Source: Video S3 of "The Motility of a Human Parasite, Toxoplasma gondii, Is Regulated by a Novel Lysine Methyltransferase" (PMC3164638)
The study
The authors study AKMT, a protein lysine methyltransferase of the intracellular parasite T. gondii. They delete its gene, put back tagged versions, and examine the parasite's lytic cycle (invasion, replication, egress from the host cell) and where the protein is found.

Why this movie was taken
It follows tagged AKMT in live parasites inside human foreskin fibroblasts during an induced-egress assay. The parasites lack their own AKMT gene (Δakmt) and express wild-type eGFP-AKMT (green). A23187, a calcium ionophore that raises calcium inside the parasite, was added to 5 µM between 0:00:30 and 0:00:49. Left panel: eGFP fluorescence; right panel: the green signal over the DIC image. Whether green is scaled equally in both panels is not stated. Each parasite has an apical complex at its anterior end; parasites sharing a vacuole are joined centrally at the residual body. Clock is h:mm:ss; frames are 6 s apart after the addition, about 4 min in all. Scale bar labelled 10 (presumably µm).

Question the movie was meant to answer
Where is eGFP-AKMT before and after ionophore addition, does its distribution change, and how does its timing relate to parasite behaviour?

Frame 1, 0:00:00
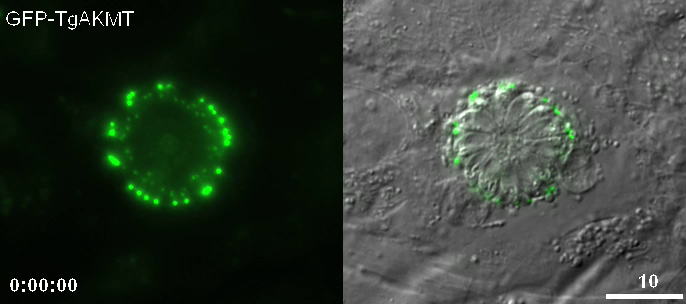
A clone of *Toxoplasma* parasites sits quietly inside a fibroblast, before ionophore, with its AKMT concentrated at the apical ends. The parasites share one vacuole as a rosette: the elongated bodies radiate from the central residual body, where their basal ends meet, and their apical ends point outward toward the host cytoplasm. eGFP-AKMT forms bright spots around the rim, at the outward tips of the parasites in DIC, which fits a pool at each apical complex, the cytoskeletal and secretory apparatus used in invasion and motility. Fainter dots lie about 2 µm inside the rim, several of them in pairs behind a bright tip. They may be apical complexes of two daughters budding inside each mother, the way this parasite divides (PMC5375643), or tips of parasites at other depths. The bodies carry only weak, diffuse AKMT. A faint disc about 3 µm across marks the hub, probably the residual body, so a little AKMT already sits in this shared remnant.

In other work, a rise in parasite calcium triggers microneme secretion and actin-myosin gliding, which let parasites break out of the vacuole and host cell. A23187 will impose that rise artificially. Because the parasites lack their own AKMT, the tagged enzyme is their only copy, so its position reports where the working protein is. The test is whether calcium moves AKMT, and whether it does so before or after the parasites begin to move. For now the rosette is intact, with no sign of egress.

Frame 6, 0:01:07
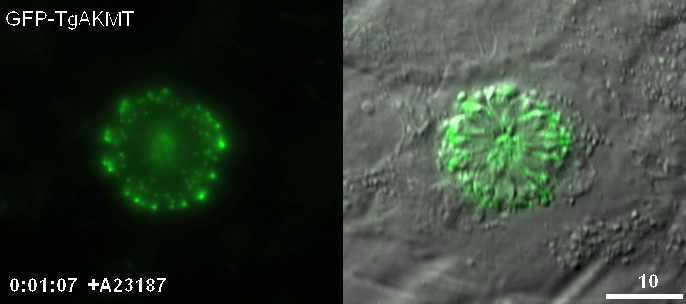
AKMT starts to leave the apical complexes and enter the parasite bodies, while the rosette is still intact. It stays apical until ionophore arrives. Already at 0:00:49, the first frame with A23187, a few parasites have lost their crisp tip spot to a haze at the front of the body, so release begins parasite by parasite. Many tips are dimmer by 0:00:55, and overall they have lost at least two-fifths of their signal by 0:01:07. AKMT reaches the basal hub later: it is unchanged there through 0:00:55, then rises at 0:01:01 and more than doubles by 0:01:07. This front-to-back order fits AKMT spreading through each body and into the residual body. Synthesis is too slow to explain it, and bleaching would dim the spots without brightening the centre, so calcium is probably loosening AKMT's apical hold. In other work that release also needs actin polymerisation (PMC13518913); this movie does not show the link.

The loss is selective. The dots inside the rim stay sharp and lose much less than the tips, so the refocusing at the addition and again at 0:01:07 is a poor explanation for the dimming. The sudden flood of signal over the DIC image is probably a display change, because the fluorescence alone rises only modestly. The parasites have not separated or begun to move out, so redistribution precedes visible motility.

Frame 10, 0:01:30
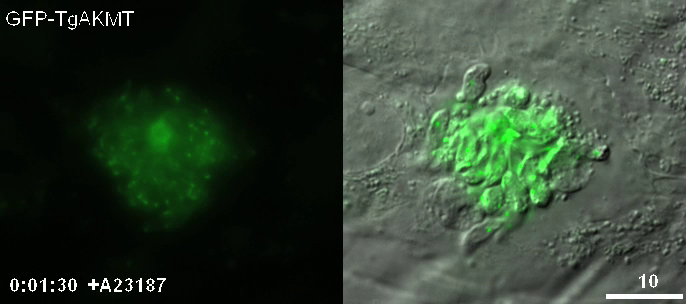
The parasites have begun egress, and AKMT's apical release continues as they start to move. The rosette holds its radial order at 0:01:13, while the tips fade further and the bodies and centre brighten through 0:01:18, when the hub holds about three times its starting AKMT signal. Bodies shift and gaps open at about 0:01:18. At 0:01:24 they are clearly displaced and one already edges past the rim, and by 0:01:30 several extend beyond it, one bent and narrowed at its waist as if squeezing through a barrier. The switch from first shifting to breakout thus takes about 12 s.

This order supports AKMT redistribution starting before visible movement, though it does not show that release causes motility. Calcium probably also drives microneme secretion and actin-myosin gliding, neither of which is labelled. Release is incomplete and selective: by 0:01:24 the tips have faded to the brightness of the dots inside them, while those inner dots have barely changed. Mature apical complexes therefore seem to give up AKMT that the inner structures, perhaps daughter apical complexes, retain. The bright centre resolves by 0:01:30 into a compact round body at the hub, as expected of the residual body, with overlapping basal ends adding to the glow before that.

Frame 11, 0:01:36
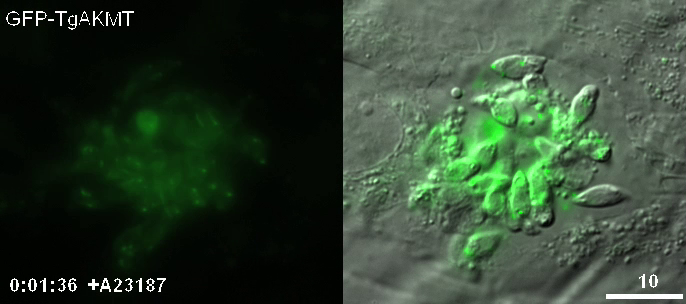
The clone now disperses: parasites have left their radial positions, and several spindle-shaped bodies lie singly well outside the old rim only 6 s after the first clear breakouts. Displacements of several micrometres in that time fit actin-myosin gliding, which in a 3D gel averages about 0.6 µm/s with peaks near 2 µm/s (PMC3906025). The vacuole and host membranes are probably breached, though neither is labelled.

Faint AKMT fills whole bodies, including the parasite that has moved out beyond the lower rim. This fits release into the cytoplasm, but many discrete spots remain, some of them clustered near one end of a body. Some are drawn into streaks, probably by movement during exposure, and sequential imaging may explain why signal and DIC bodies do not always line up, so spot loss cannot be measured here.

As the bodies clear away, a compact round AKMT-filled body about 3 µm across stays near the former centre, now displaced 2–3 µm from the hub. It is probably the residual body, which in other work stays intact during ionophore-induced egress and is left behind (PMC5375643).

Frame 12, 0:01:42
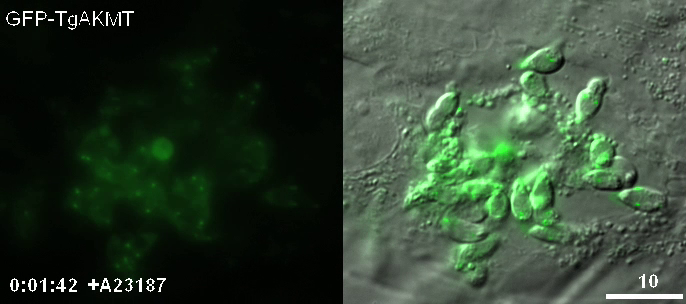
The parasites keep gliding outward and have largely emptied the vacuole's centre, though not all leave together. The spindle-shaped parasite beyond the right rim, if it is the same one, advanced about 5 µm in 6 s, near 1 µm/s and within the range for actin-myosin gliding. A neighbour at the upper right barely advances and is pinched behind its outward end, probably squeezing through a membrane or host cortex; similar constrictions are seen in other work when parasites push through small pores (PMC9436145). A few lower parasites still lie side by side.

AKMT remains diffuse in the dispersing bodies, and with less motion blur discrete spots stand out. The pinched parasite shows their layout: one spot at its outward tip, which keeps some AKMT at the apical complex, and a pair about 2 µm behind it. One apical spot plus two inside is what a mother carrying two budding daughters would show, so the pair are probably daughter apical complexes, though daughters are not labelled.

The round AKMT-filled body has shifted about 4 µm, consistent with a residual body no longer held by the parasites.

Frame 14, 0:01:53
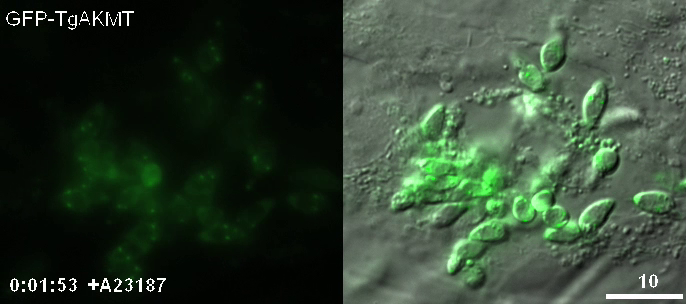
Dispersal is now uneven: some parasites glide away while others stay beside the emptied vacuole. A parasite from the right rim, if correctly tracked, covers about 5 µm in each 6 s step, again near 1 µm/s. The one beyond it, which ran earlier, now advances only about 1 µm per step, suggesting that gliding is intermittent. Three parasites at the lower margin go from elongated to round profiles, probably tipping upright. That would fit the upright twirling known in other work, but rotation is not resolved.

The pinched parasite regains a smooth outline with almost no net advance. The constriction therefore relaxed or its barrier gave way, and my squeezing explanation is less secure.

Its paired internal AKMT spots persist while the body signal stays diffuse, which keeps the daughter interpretation plausible. The round glow drifts another 3–4 µm toward the remaining cluster, as a passively carried residual body would.

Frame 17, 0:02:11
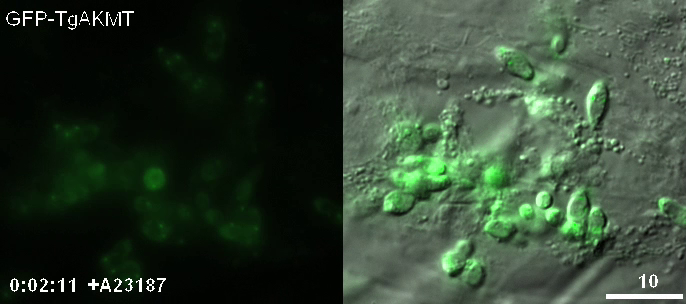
Egress is now mostly a staggered departure, with several parasites reorienting or leaving the focal plane while AKMT stays largely redistributed. An out-of-focus body crosses the right side at nearly 1 µm/s and is gone by 0:02:05. The right-rim parasite narrows into two lobes at 0:02:05, then probably joins the lower cluster by 0:02:11, as if squeezing through a host barrier. The parasite with paired internal spots hardly moves, showing that redistributed AKMT does not by itself mean sustained gliding.

The three round profiles shrink from about 3 to 2 µm across. Rather than losing volume, these parasites are probably upright, with focus now cutting nearer their tapered ends; twirling remains unresolved.

AKMT fills bodies diffusely, and some discrete spots persist, with no clear return of bright apical pools. The round AKMT-filled body has nearly stopped drifting and shows a slightly brighter rim. It carries no apical spot and is brighter than the parasite bodies around it, so a residual body that took up released AKMT fits better than an upright parasite.

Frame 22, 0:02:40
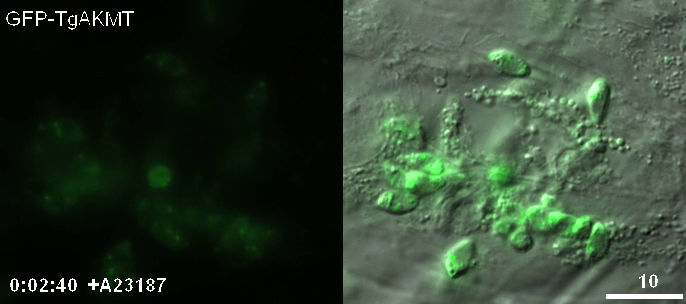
Lateral escape has largely given way to slow reorientation and departures through focus, with AKMT still redistributed almost two minutes after ionophore. The small parasite above the clone fades by 0:02:17, and the one at the far right slides on slowly and is gone by 0:02:40. Most others move less than about 1 µm per step. The three round profiles lose their crisp outlines and blend into the lower cluster, while the elongated parasite beside them foreshortens between 0:02:28 and 0:02:40. They are probably tilting or moving along the optical axis, perhaps around host material; twirling is still not shown.

The upper-right parasite barely moves and keeps both its tip spot and its internal AKMT spots. Elsewhere, spots and diffuse body signal persist, with no clear rebuilding of apical pools. Overall fluorescence dims modestly, which bleaching or defocus could explain without AKMT loss. The round AKMT-filled body stays nearly still and lacks a sharp body outline in DIC, as a residual body lying out of the DIC focus would.

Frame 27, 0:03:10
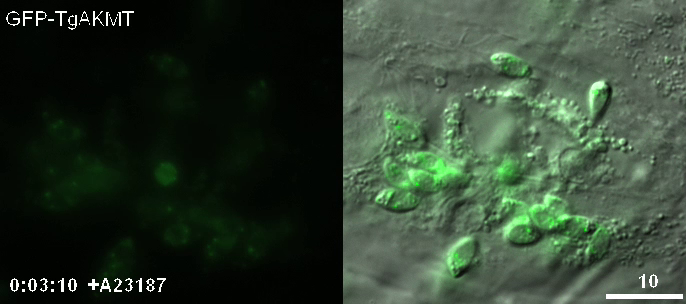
The remaining parasites have nearly stopped travelling, and tilting now dominates over gliding, with AKMT still redistributed more than two minutes after ionophore. At the lower edge of the cluster, a parasite that had risen into focus as a small round profile widens from about 3 to 4–4.5 µm and becomes oval, mostly by 0:02:58. Swelling is unlikely to be so quick and local, so it is probably tipping over or shifting through focus, which shows that a small round profile can be an end-on or tapered section of an elongated parasite. Parasites left of the old vacuole also gain clearer outlines with little displacement. An out-of-focus body crosses the upper right at more than 1 µm/s between 0:02:52 and 0:03:10, either a parasite at another depth or something carried by the medium.

In the oval parasite, AKMT lies diffusely around a dimmer interior, suggesting a cytoplasmic pool that partly spares an organelle, perhaps the nucleus, and a discrete spot remains. The upper-right parasite stays put and keeps its spots. No apical pools visibly rebuild, so release has not reversed over this interval. The round AKMT-filled body, probably the residual body, drifts only about 1 µm.

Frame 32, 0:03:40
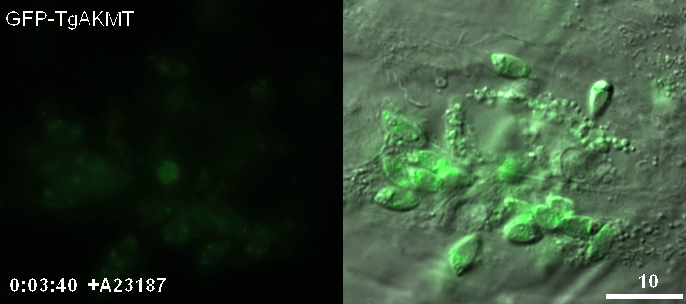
The remaining parasites have stopped gliding, and what still moves lies out of focus and may be drifting. The bodies beside the old vacuole hold position for 30 s, and only a few lower-cluster parasites tilt or change outline slightly. Out of focus, one body leaves past the right edge at about 0.7 µm/s by 0:03:22. A second enters from the upper right at 0:03:28 and covers roughly 6–9 µm per step, with an AKMT haze at 0:03:34 and 0:03:40 that marks it as a parasite at another depth. A third blurred body passes near the left-hand parasites from 0:03:34 and, if it is the same one at 0:03:40, moves near 3 µm/s, above the peak near 2 µm/s measured for gliding in gel (PMC3906025). All head roughly the same way, so drift in the medium is a stronger explanation than gliding.

AKMT shows no visible return to the apical ends about three minutes after ionophore. It stays diffuse in the stationary bodies, and the upper-right parasite keeps discrete spots, so redistribution persists after travel stops. Many spots fade along with the overall fluorescence, probably through bleaching or defocus, while the overlay's stronger signal is likely display scaling. The round AKMT-filled body persists, barely moving.

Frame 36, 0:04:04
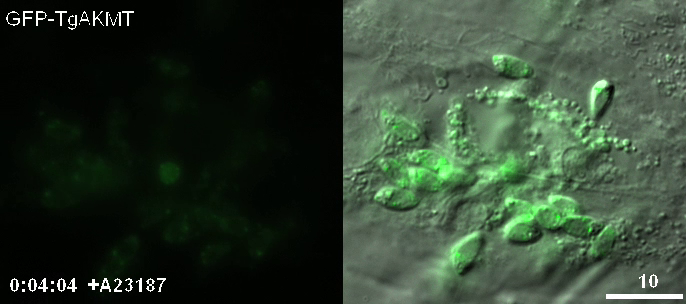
The egress response has essentially run its course here: the remaining parasites stay outside the old vacuole without gliding, and AKMT remains redistributed more than three minutes after ionophore. The out-of-focus parasite that entered earlier is gone by 0:03:46, and another small blurred body appears only at 0:03:52, above the parasites left of the old vacuole. Such brief passages fit material carried by the medium at least as well as gliding. One lower-cluster parasite changes outline slightly by 0:03:52, probably by tilting.

AKMT stays diffuse through the stationary bodies, with no visible rebuilding of apical pools. Discrete spots persist at the end of one lower-cluster parasite and inside its neighbour. The end spot may be retained apical AKMT, and the inner one a daughter apical complex. The round AKMT-filled body, probably the residual body, remains brighter than any parasite body.

Across the movie, apical AKMT began to disperse before visible movement and stayed dispersed after most of it stopped. Dispersal therefore does not simply track gliding; calcium kept high by the ionophore could sustain it, though calcium is not measured and causation is not tested.

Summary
AKMT is held at the apical complex of resting intracellular parasites, and a calcium ionophore disperses it into the parasite body as egress begins. At 0:00:00 the clone forms an intact rosette, with bright AKMT at its outward-pointing tips and a faint disc at the hub, probably the residual body. A23187 arrives between 0:00:30 and 0:00:49. A few tips dissolve into haze by 0:00:49, many dim by 0:00:55, and AKMT builds at the basal hub from 0:01:01, reaching about three times its starting signal there by 0:01:18. Fainter dots inside the parasites barely change. Parasites shift from about 0:01:18, break past the rim by 0:01:24–0:01:30 and scatter by 0:01:36, some at about 1 µm/s. That speed fits actin-myosin gliding, which in other work is triggered by calcium together with microneme secretion; neither is labelled here. Departure is staggered: some parasites glide away while others pause, tilt or stay near the emptied vacuole. Most travel has ended by about 0:03:10. AKMT remains diffuse, with some discrete spots, to 0:04:04, and no apical pools visibly rebuild, although fading fluorescence would make a weak recovery hard to see.

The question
The movie answers most of this. AKMT's location before ionophore is clear at 0:00:00: it is concentrated at the apical ends. Its change to a diffuse body signal is well supported by 0:01:07–0:01:36 and persists at 0:01:53, 0:03:10 and 0:04:04. Refocusing does not explain it, because the dots just behind the tips stay sharp while the tips fade. The order is also supported: tip loss at 0:00:49–0:00:55 and hub gain at 0:01:01 come before the first shifts at about 0:01:18. The lead is roughly 15–30 s, blurred by 6 s sampling and the uncertain addition time. The movie cannot show that release causes motility, and has no vehicle control, calcium readout or catalytically dead AKMT. In the paper's Video S1, Δakmt parasites hold formation for 6 min after A23187, while AKMT-expressing parasites begin to scatter within a minute, so egress needs AKMT. Elsewhere, AKMT release needs actin polymerisation (PMC13518913), so it may be coupled to motor activation rather than simply upstream of it.

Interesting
1. Many parasites show one tip spot and a pair about 2 µm behind it (clearest at 0:01:42–0:02:11). As the tips lose most of their AKMT, to 0:01:24, the inner dots hold theirs. They may be daughter apical complexes that do not release AKMT. Confidence is fairly high for the difference, moderate for the identity. Test: co-image a daughter-scaffold marker such as IMC1 or IMC3, and quantify release from mother and daughter complexes.

2. The faint disc at the hub of the resting rosette fills with AKMT as the tips empty, stays behind as parasites leave, drifts several micrometres, then nearly stops. It is probably the residual body, so released AKMT seems to enter cytoplasm shared by the clone; in other work vacuole-mates exchange cytosolic GFP within about 20 s, and the residual body is left behind at egress (PMC5375643). Confidence is moderate to high. Test: a residual-body marker in z-stacks, and photobleaching of one parasite or the hub during release.

3. Clone-mates differ in how far they travel although AKMT disperses widely, so dispersal is not sufficient for sustained gliding. Calcium, cell-cycle stage or adhesion may differ. Confidence is fairly high for the variation, low for its cause. Test: image a calcium sensor with tagged AKMT, tracking individual parasites in 3D.

